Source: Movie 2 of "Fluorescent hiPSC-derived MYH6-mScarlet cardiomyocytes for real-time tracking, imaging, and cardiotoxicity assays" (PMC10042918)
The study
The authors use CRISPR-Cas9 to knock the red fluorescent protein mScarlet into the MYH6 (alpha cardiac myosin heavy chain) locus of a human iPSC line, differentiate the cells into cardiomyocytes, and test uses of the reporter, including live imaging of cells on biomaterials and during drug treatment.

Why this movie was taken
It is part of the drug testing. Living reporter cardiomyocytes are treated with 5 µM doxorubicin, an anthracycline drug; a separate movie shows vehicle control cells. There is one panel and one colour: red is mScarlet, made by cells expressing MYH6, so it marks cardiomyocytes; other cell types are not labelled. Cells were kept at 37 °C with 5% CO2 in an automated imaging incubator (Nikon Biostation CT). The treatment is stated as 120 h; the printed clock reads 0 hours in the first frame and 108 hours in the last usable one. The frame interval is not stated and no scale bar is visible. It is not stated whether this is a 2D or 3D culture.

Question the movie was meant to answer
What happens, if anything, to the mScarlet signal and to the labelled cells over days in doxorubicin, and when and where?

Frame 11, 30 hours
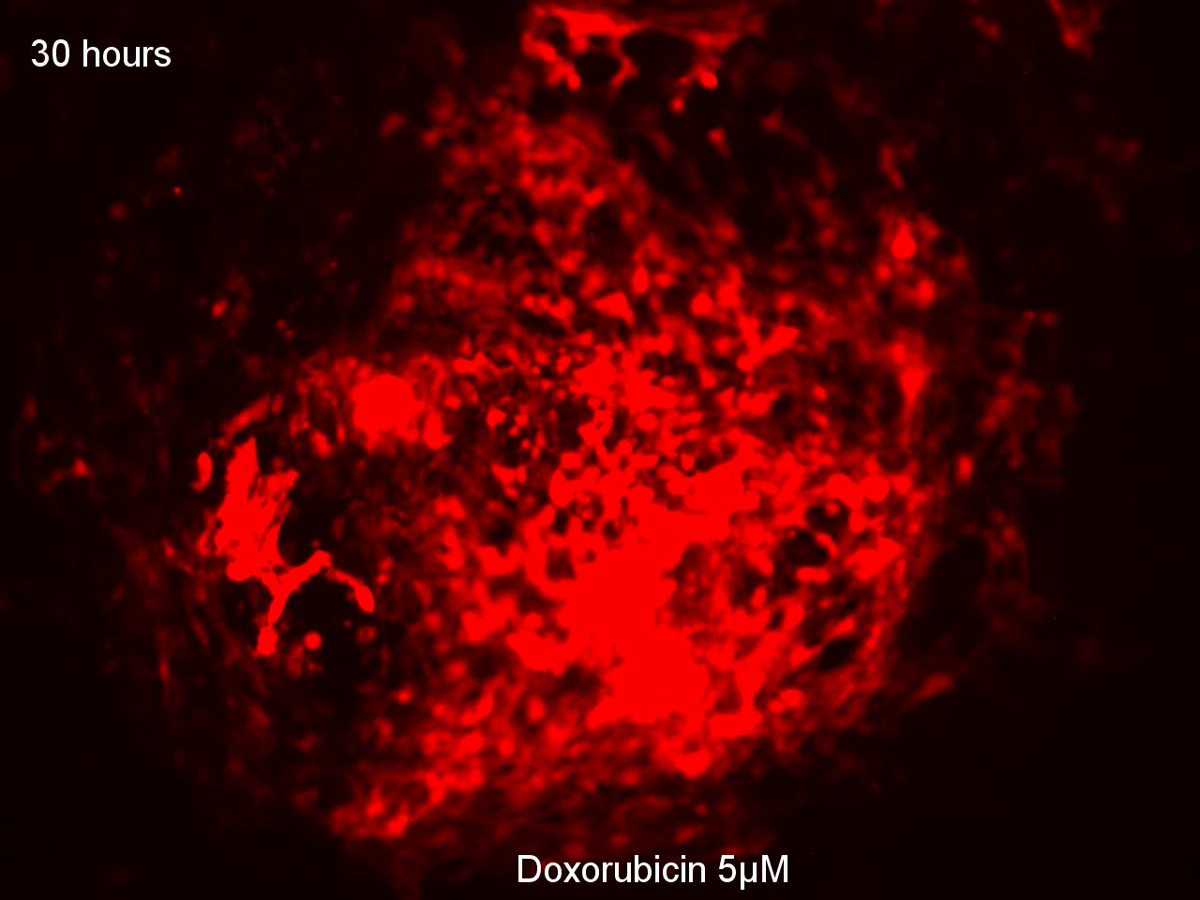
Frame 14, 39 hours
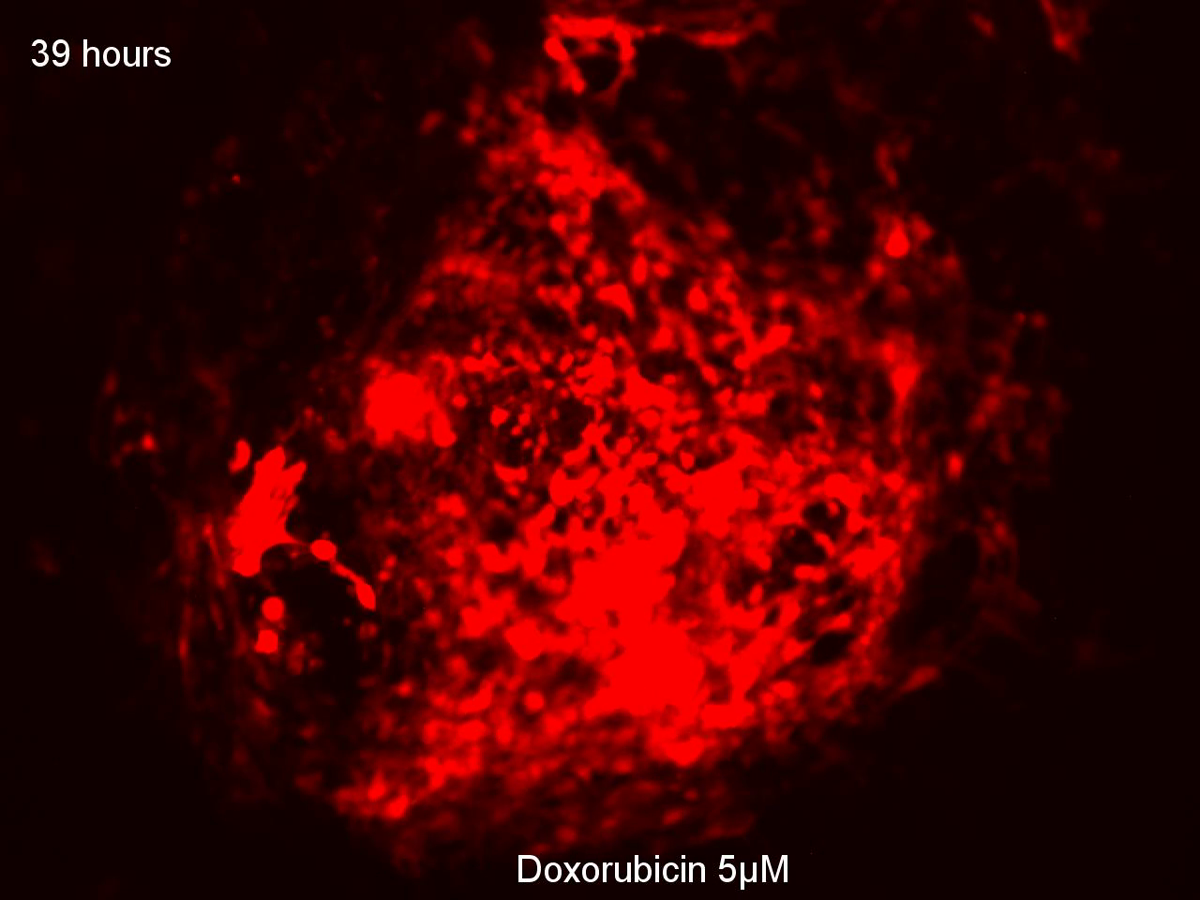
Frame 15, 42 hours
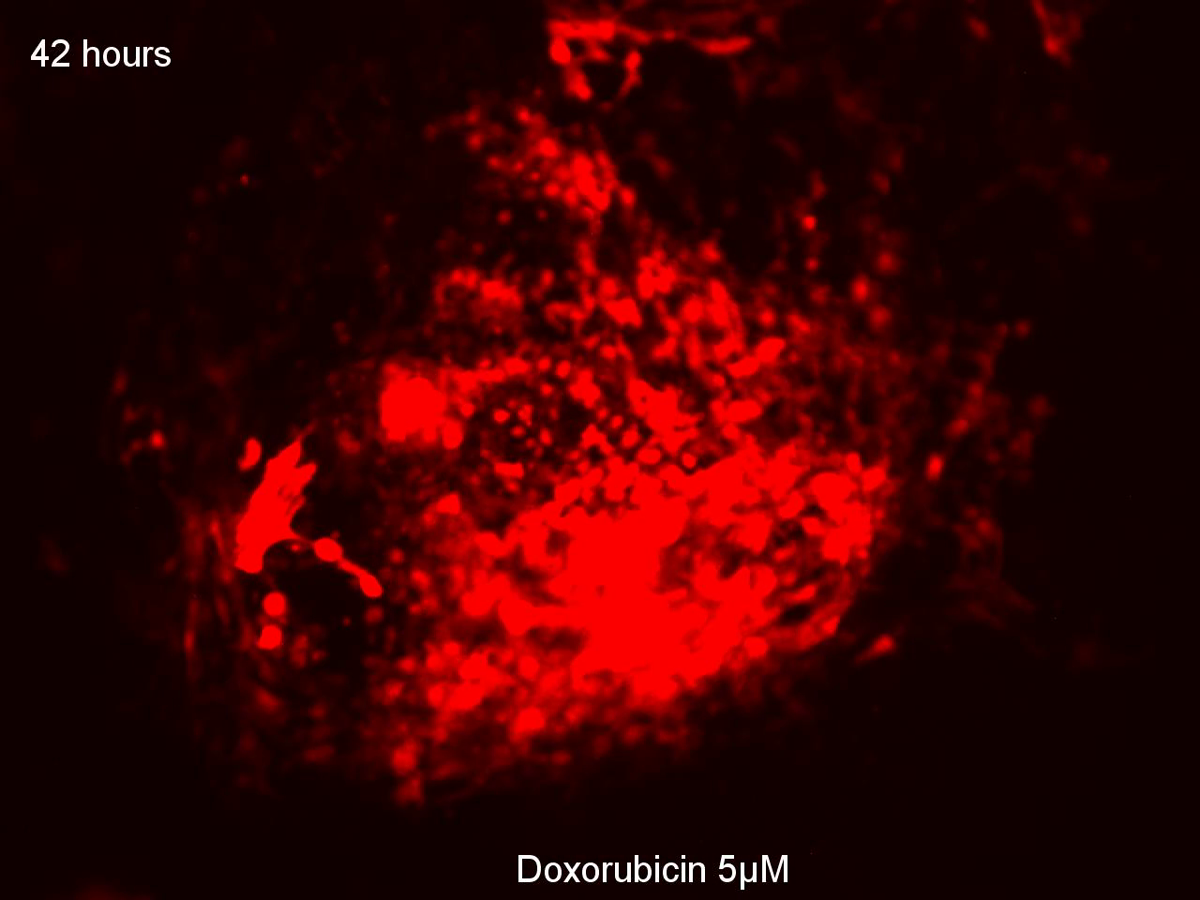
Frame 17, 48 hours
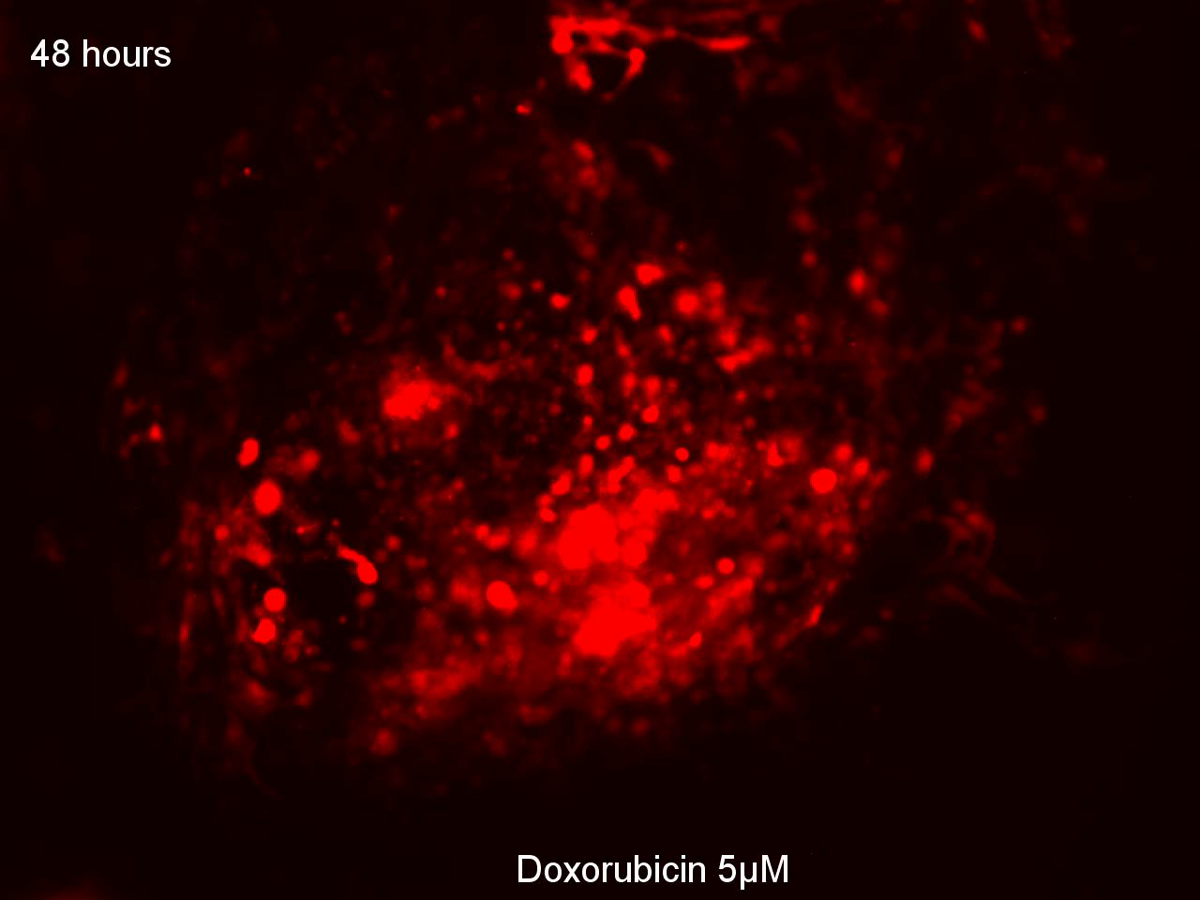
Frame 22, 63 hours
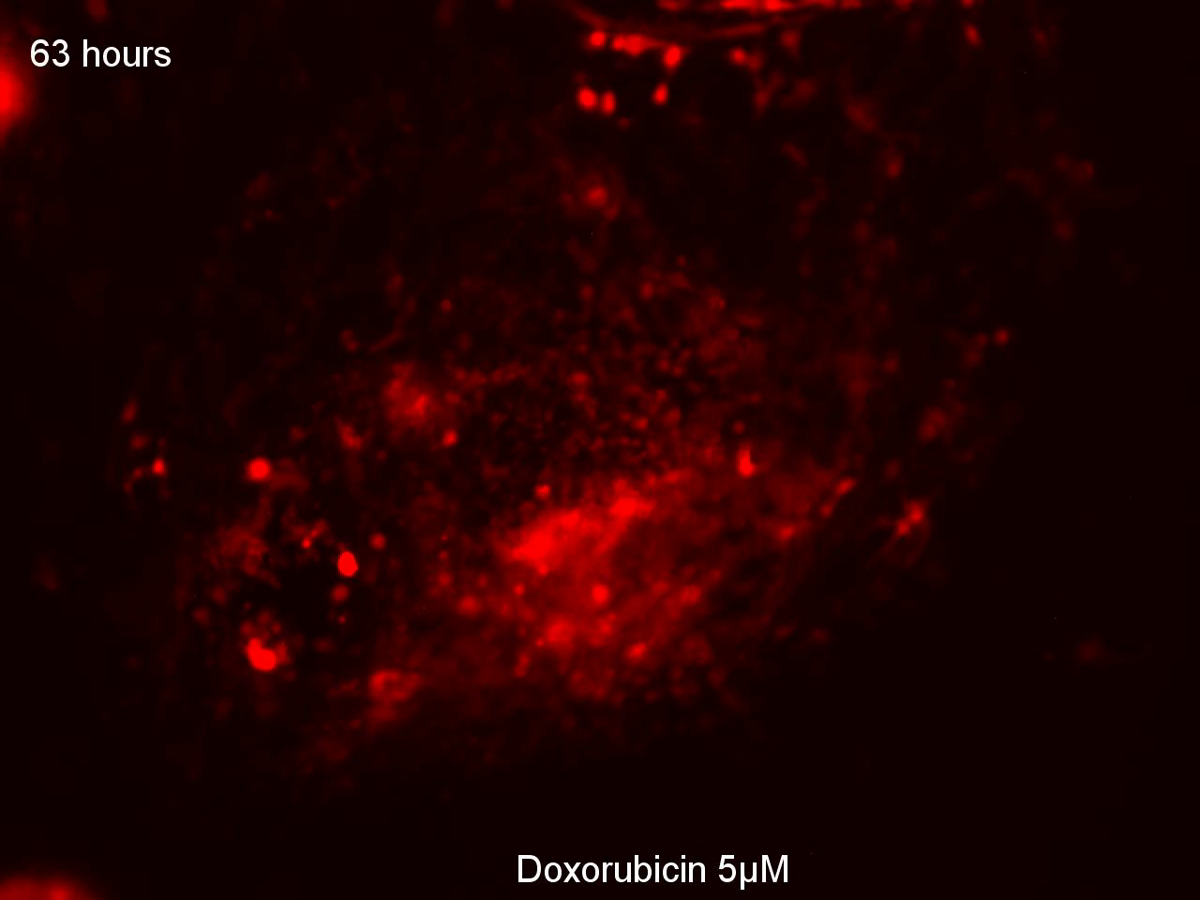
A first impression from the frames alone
Sudden tissue compaction immediately before the collapse in signal. Seen: between 39 and 42 hours the lower border and one flank pull inward, holes narrow and core patches merge. The steepest signal loss follows at 45-48 hours. Inference: a loosening sheet may gather under its own tension, or dying cardiomyocytes may go into sustained contracture from ATP loss or calcium overload, which is known to shorten injured heart cells. Compaction could therefore be an early mechanical warning of mass death. A brightness-only readout would miss it, because packing raises local signal.

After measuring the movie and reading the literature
Drug-treated heart tissue contracts as signal collapse begins
In one dish of lab-grown human heart tissue, about 40 hours into doxorubicin, the tissue drew inward by about 14% of its area within one 3-hour interval, at the start of a collapse in its red signal, but this single movie cannot show that the contraction causes or warns of cell death.

This is one event in one tissue, with frames every 3 hours and no measurement of force, calcium, ATP or death. Cause and mechanism are untested.

A dense patch of human cardiomyocytes in 5 uM doxorubicin was followed by its red myosin reporter. The first reader saw the patch pull inward between 39 and 42 hours, before its signal collapsed, and suggested that compaction warns of mass death.

The movement is real. In that interval the labelled tissue lost about 14% of its area, against about 2% at most in any earlier interval; imposed test shrinkages were recovered exactly. Of 158 tiles, 125 shrank more than 5%, compared with 2 to 27 in the four intervals before. Undoing the motion raises image correlation from 0.64 to 0.95, so the same cells moved together. The right flank shrank most and the upper tip and top band did not, though tracking is weakest at the lower and right margins. The tissue never re-expanded, which excludes a chance beat. The one matched vehicle control shows no such step in 40 intervals.

The order of events is less clear. The steepest loss does follow: reliable tiles kept a median 86% of area-corrected signal during compaction, then 75% and 77% in the next two intervals. But loss already exceeded 5% in 136 of 158 tiles during compaction, and whole-field signal was down 15%. Area correction assumes a linear display, so part of that early loss could be clipping; raw brightness nevertheless fell 7% in the least compacted third. Rounded cells are visible at 42 hours. Compaction is not needed locally: 24 of 30 reliably tracked uncompacted tiles lost over 40% by 48 hours, and compaction did not predict subsequent loss (rho 0.03).

Evidence against my reading is that shrinking tiles slightly outnumbered losing tiles just before the step (27 against 15), and that most later loss came without further shrinkage (98 of 145 tiles). A tissue-level order of compaction then death therefore stays possible.

I favour a tensed tissue retracting as attachments fail at the start of a wave of death. Contracture from energy or calcium failure is a close rival, known in ischaemic muscle. A handling disturbance is not fully excluded.

The paper's text reports fluorescence shutdown, and Fig 7 shows only the sparse cells; supplementary images could not be opened. The nearest study tracks falling monolayer impedance at the same dose. What remains new is an image of the inward step: a new case of a known kind, awaiting replicates.

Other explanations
1. Sustained contracture from ATP loss or calcium overload, about 28%. For: sudden, coherent, permanent, and ahead of most of the loss; contracture is established in ischaemic heart muscle. Against: uneven, and absent in upper regions that faded in step; the decisive tests (calcium, ATP, myosin inhibition) cannot be run here. It may coexist with adhesion failure.
2. Mechanical disturbance at 39-42 h (medium change, handling, flow), about 10%. For: a faint out-of-focus object first shows at lower left at 42 h (corner mean 15.6->18.5). Against: similar values occurred at 2-15 h, outlying structures keep position, the control has no step, and no exchange during treatment is mentioned in the passages read. No handling log is available.
3. Edge dimming that mimics movement, under 4%: contradicted by correlation 0.64->0.95 after warping.
4. Drift, focus or magnification, under 2%: global shift about 2 px and strain is regional.
5. A frame at peak beat, under 2%: no re-expansion.

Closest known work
Nearest: PMC7956936 (opened by keyword). hiPSC cardiomyocyte monolayers in 0-5 uM anthracycline, impedance every 90 min for 48 h; cell index, combining attachment, shape and viability, falls with dose. Same drug, dose, cell type and time window. Left as new: an image of one tissue-wide, permanent inward step at 39-42 h; no compaction was described in the passages read.
PMC5353581 (opened by keyword): doxorubicin causes death-receptor apoptosis and falling cell index. No sheet deformation in passages read.
PMC7265390 (opened by keyword): constructs in 10 uM doxorubicin lose beating motion by 24 h and stop by 72 h. Beating, not permanent shortening.
PMC12925965 (opened by keyword): doxorubicin in engineered heart tissue; terms for contracture, resting tension and compaction returned one unrelated passage.
PMC12325465 (opened by keyword): review of hypercontracture, irreversible shortening linked to heart-cell death. Same kind of event; differs in ischaemia-reperfusion and minutes.
PMC7771078 (abstract opening only): calcium signalling after laser killing of one heart cell. No drug.

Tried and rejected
Drift, beat phase, pure dimming and saturation were tested and rejected as the sole cause of the movement. Local compaction as a predictor of later local loss: not supported in 158 tiles (rho 0.09) or 150 reliably tracked tiles (rho 0.10 by 48 h, 0.03 for 42-48 h). A brightness-only readout missing the event: only partly right; local brightness rises 10% in the most compacted third, yet whole-field signal drops 15%. One analysis returned no output and was rerun smaller. Searches for doxorubicin tissue shrinkage, contracture and retraction found no match in titles and openings; a limited search. Not possible here: calcium, ATP, force, death markers, finer timing, replicates.

